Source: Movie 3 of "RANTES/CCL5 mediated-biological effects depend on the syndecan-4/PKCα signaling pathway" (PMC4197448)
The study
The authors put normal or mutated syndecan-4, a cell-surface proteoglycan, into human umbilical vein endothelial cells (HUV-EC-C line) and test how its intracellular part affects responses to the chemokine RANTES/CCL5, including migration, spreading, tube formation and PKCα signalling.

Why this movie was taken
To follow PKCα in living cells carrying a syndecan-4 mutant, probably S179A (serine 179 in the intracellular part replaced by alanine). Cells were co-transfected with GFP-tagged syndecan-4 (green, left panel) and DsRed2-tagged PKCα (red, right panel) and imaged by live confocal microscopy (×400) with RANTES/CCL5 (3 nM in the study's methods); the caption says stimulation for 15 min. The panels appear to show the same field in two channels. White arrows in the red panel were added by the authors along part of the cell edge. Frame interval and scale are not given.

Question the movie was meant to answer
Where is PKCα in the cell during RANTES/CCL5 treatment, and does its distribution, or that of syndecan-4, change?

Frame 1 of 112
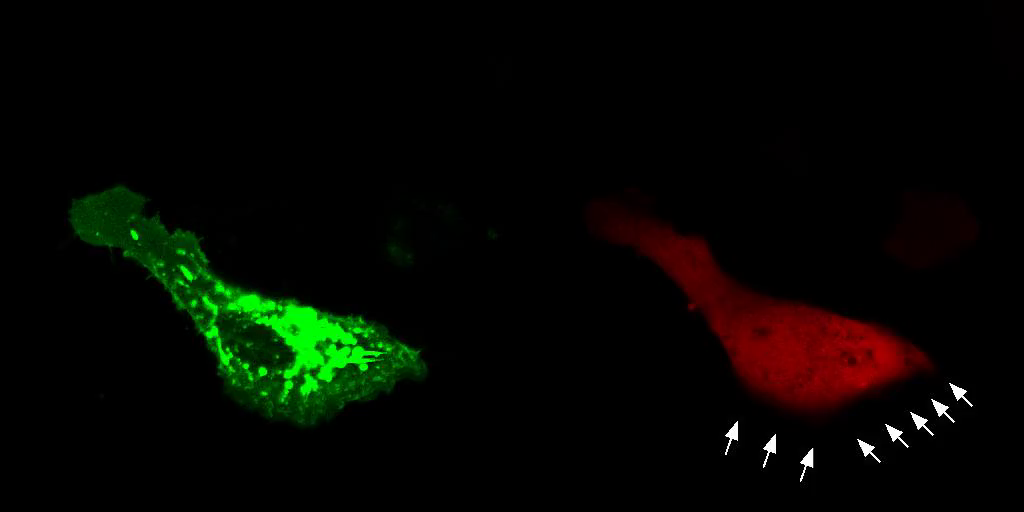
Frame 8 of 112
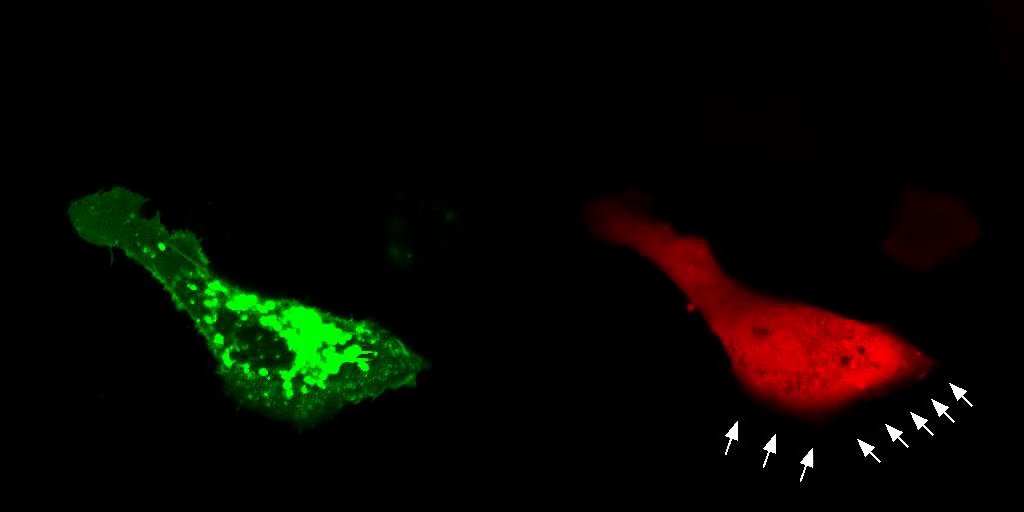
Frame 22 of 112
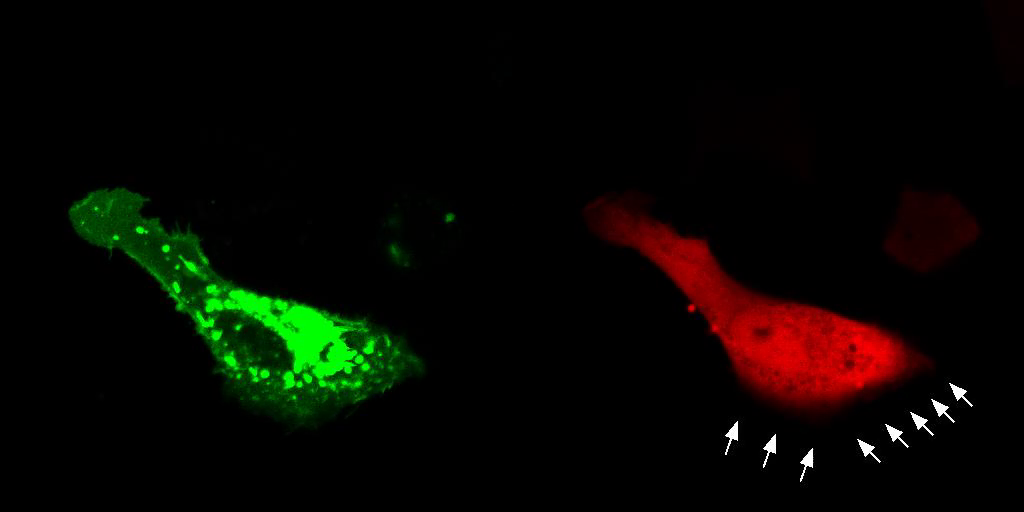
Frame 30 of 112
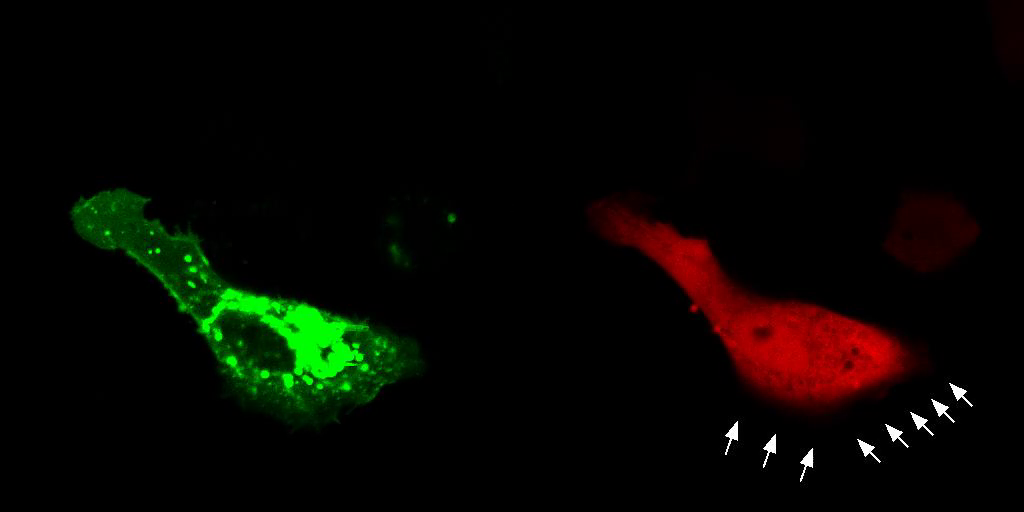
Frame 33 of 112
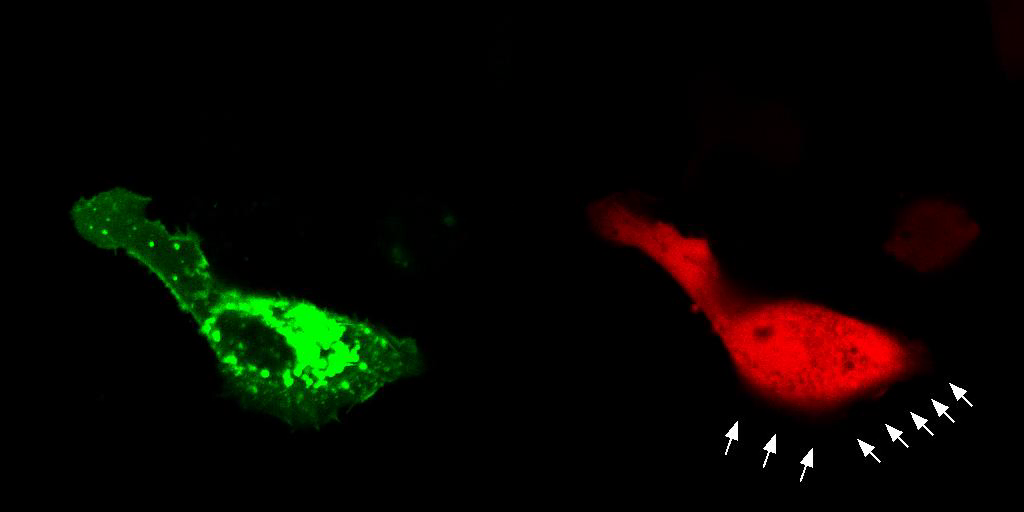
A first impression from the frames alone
Long-lived syndecan-4-positive bead concentrates PKCα away from the arrowed edge and may be a migrasome-like or shed structure. Seen: the bead is present from the start. It brightens around frames 22-26, dims around 30-48, then rounds up and stays brighter than the adjacent cytosol from about frame 51 to the end. Late on it looks almost separate from the flank, as if the edge had pulled away from it. Notes: syndecan-4 marks it throughout. Cytosol simply filling a small bulge should not exceed its source, so PKCα is probably docked, trapped or clumped there. Inference: a PIP2-rich membrane bead on a short tether, such as a migrasome-like body or a pinching vesicle, could hold both syndecan-4 and PKCα. That would make it the only place in this cell where the expected receptor-kinase module is visibly concentrated. An aggregate of the tetrameric DsRed2 tag is the main mundane alternative.

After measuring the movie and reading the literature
Bright kinase-rich knob on one cell's flank
In one cell, a round knob about 1 µm wide on the flank holds more red-tagged PKCα than the brightest cytoplasm in 36 of 63 images, without extra syndecan-4 and without moving away from the cell; why it is bright is untested, and a clump caused by the red tag is the likeliest reason.

Three tests that would decide the cause cannot be run here: a monomeric tag, a cytosolic volume marker, and photobleaching or a z-stack. What follows concerns one bead in one S179A cell.

The bead is real. A round spot, probably about 1 µm wide, sits on the unarrowed flank beside the neck in 63 of 63 unique images, red for PKCα-DsRed2 and green for syndecan-4. In 36 of 63 images its red exceeds the 99th percentile of the cell: frames 24, 26 and all unique images from 53 on. In the other 27 it does not. Clipping spoils the size of the excess: only 7 of the 36 are unclipped, at 1.12-1.22. Those seven still show that plain cytosol filling is not enough. GFP bleed-through is unlikely.

Two parts of the first reading fail. Syndecan-4 is at the level of the neighbouring membrane, median 1.01, never above 1.25 (0 of 63), so the receptor-kinase pair is not visibly concentrated together. And the edge does not pull away: the bead stands 8.0-8.4 px beyond the flank in all six epochs.

The brightening and dimming are real in the recording, but their cause is open. Focus contributes: brightness follows the neck/body index (rho 0.84; 0.77 with time trend removed), and a second bead moves in the same direction in 9 of the 10 largest steps. Against focus as the whole story, only 4 of those 10 steps match large whole-frame changes (base rate 7 of 62), some of which are the early gain step; an index farther from the bead falls to 0.16 once time is removed; and the second bead dims after frame 66 while the first stays bright.

The likeliest reading, 45%, is an attached knob holding a clump of tagged kinase, because DsRed tetramers aggregate in another system (PMC5342341). Yet the WT cell has similar specks late, so aggregation in this cell is unproven. PKCα trapped by membrane lipid is the main rival, 28%. A migrasome is unlikely: no fibre is visible, and fibres are detectable in the WT movie.

No match was found in 0 of 2 other PKCα movies, but that cannot speak to genotype. Figs 1, 2, 4 and 5 and the supplement show no S179A PKCα image; Fig. 2B's S179A cell is green only. What is left as new is one unexplained knob. I score it low.

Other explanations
1. PKCα docked or trapped in a lipid-rich membrane knob, including a real rise over time (28%). For: red excess at a membrane bulge, the mutant predicted to activate PKCα, brightness not fully explained by focus. Against: no added syndecan-4; no rim seen, though clipping makes that a weak test.

2. Debris or autofluorescent particle stuck to the cell (10%). For: round, persistent, bright in both channels. Against: follows the cell closely; green matches the membrane line.

3. Migrasome-like or pinching vesicle (8%). For: size within 0.5-3 µm. Against: no retraction fibre visible, present from frame 1, stand-off constant; published sites are fibre tips or junctions, over hours. The WT cell's fibres show the assay can detect them. No tetraspanin marker.

4. DsRed-rich acidic or autophagic body beside the membrane (6%). For: DsRed aggregates are linked to autophagy. Against: protrudes beyond the flank.

5. Plain cytosol in a thick bleb (3%). Against: 36 of 63 images above cell p99. Fits the 27 images below it, unless those are defocused.

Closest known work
Nearest opened: PMC5342341, DsRed tetramers form aggregates and residual bodies. Same: tag family, dense red inclusions. Differs: free DsRed in mouse tissues, no PKCα. 

PMC11471451 (opened): syndecan-4 forms membrane condensates, disrupted by Ser179 phosphorylation; the S-to-A form recruits syntenin. Same: S-to-A mutant, membrane clusters. Differs: syndecan-4 itself clusters there, not here; partner is syntenin.

PMC11473597 (opened at passages): migrasomes. Same: size. Differs: site, origin, time scale.

PMC10397319 (opened, no PKC or syndecan match; abstract): PIP2 and Rab35 at migrasome sites on retraction fibres.

PMC13213987 (search opening only): bleb-base sequestration of membrane proteins.

Left as new: one flank knob with PKCα-DsRed2 above cytosol and syndecan-4 at membrane level. Searches found no direct match, which is not proof of absence.

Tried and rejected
Rejected: separation from the flank; selective syndecan-4 enrichment (0 of 63); GFP bleed-through.

Withdrawn from my first version: that most large bead steps coincide with whole-frame changes (4 of 10), that focus accounts for most of the brightness story, and the label artefact, since the tag cause was never tested. Also corrected: frame 51 is at 0.99, not above cell p99.

Failed or weak measurements: a check dark-spot search hit the box corner (replaced); a check percentiles included arrows and its tip box was misplaced (tip redone in a check, WT); green-lamella box fell outside the cell; Movie 4 spot finder is noise.

Other edge structure: the right tip bead carries both labels, red 89 or about 0.46 of cell p99 at frame 78, so it is not red-enriched over cytosol.

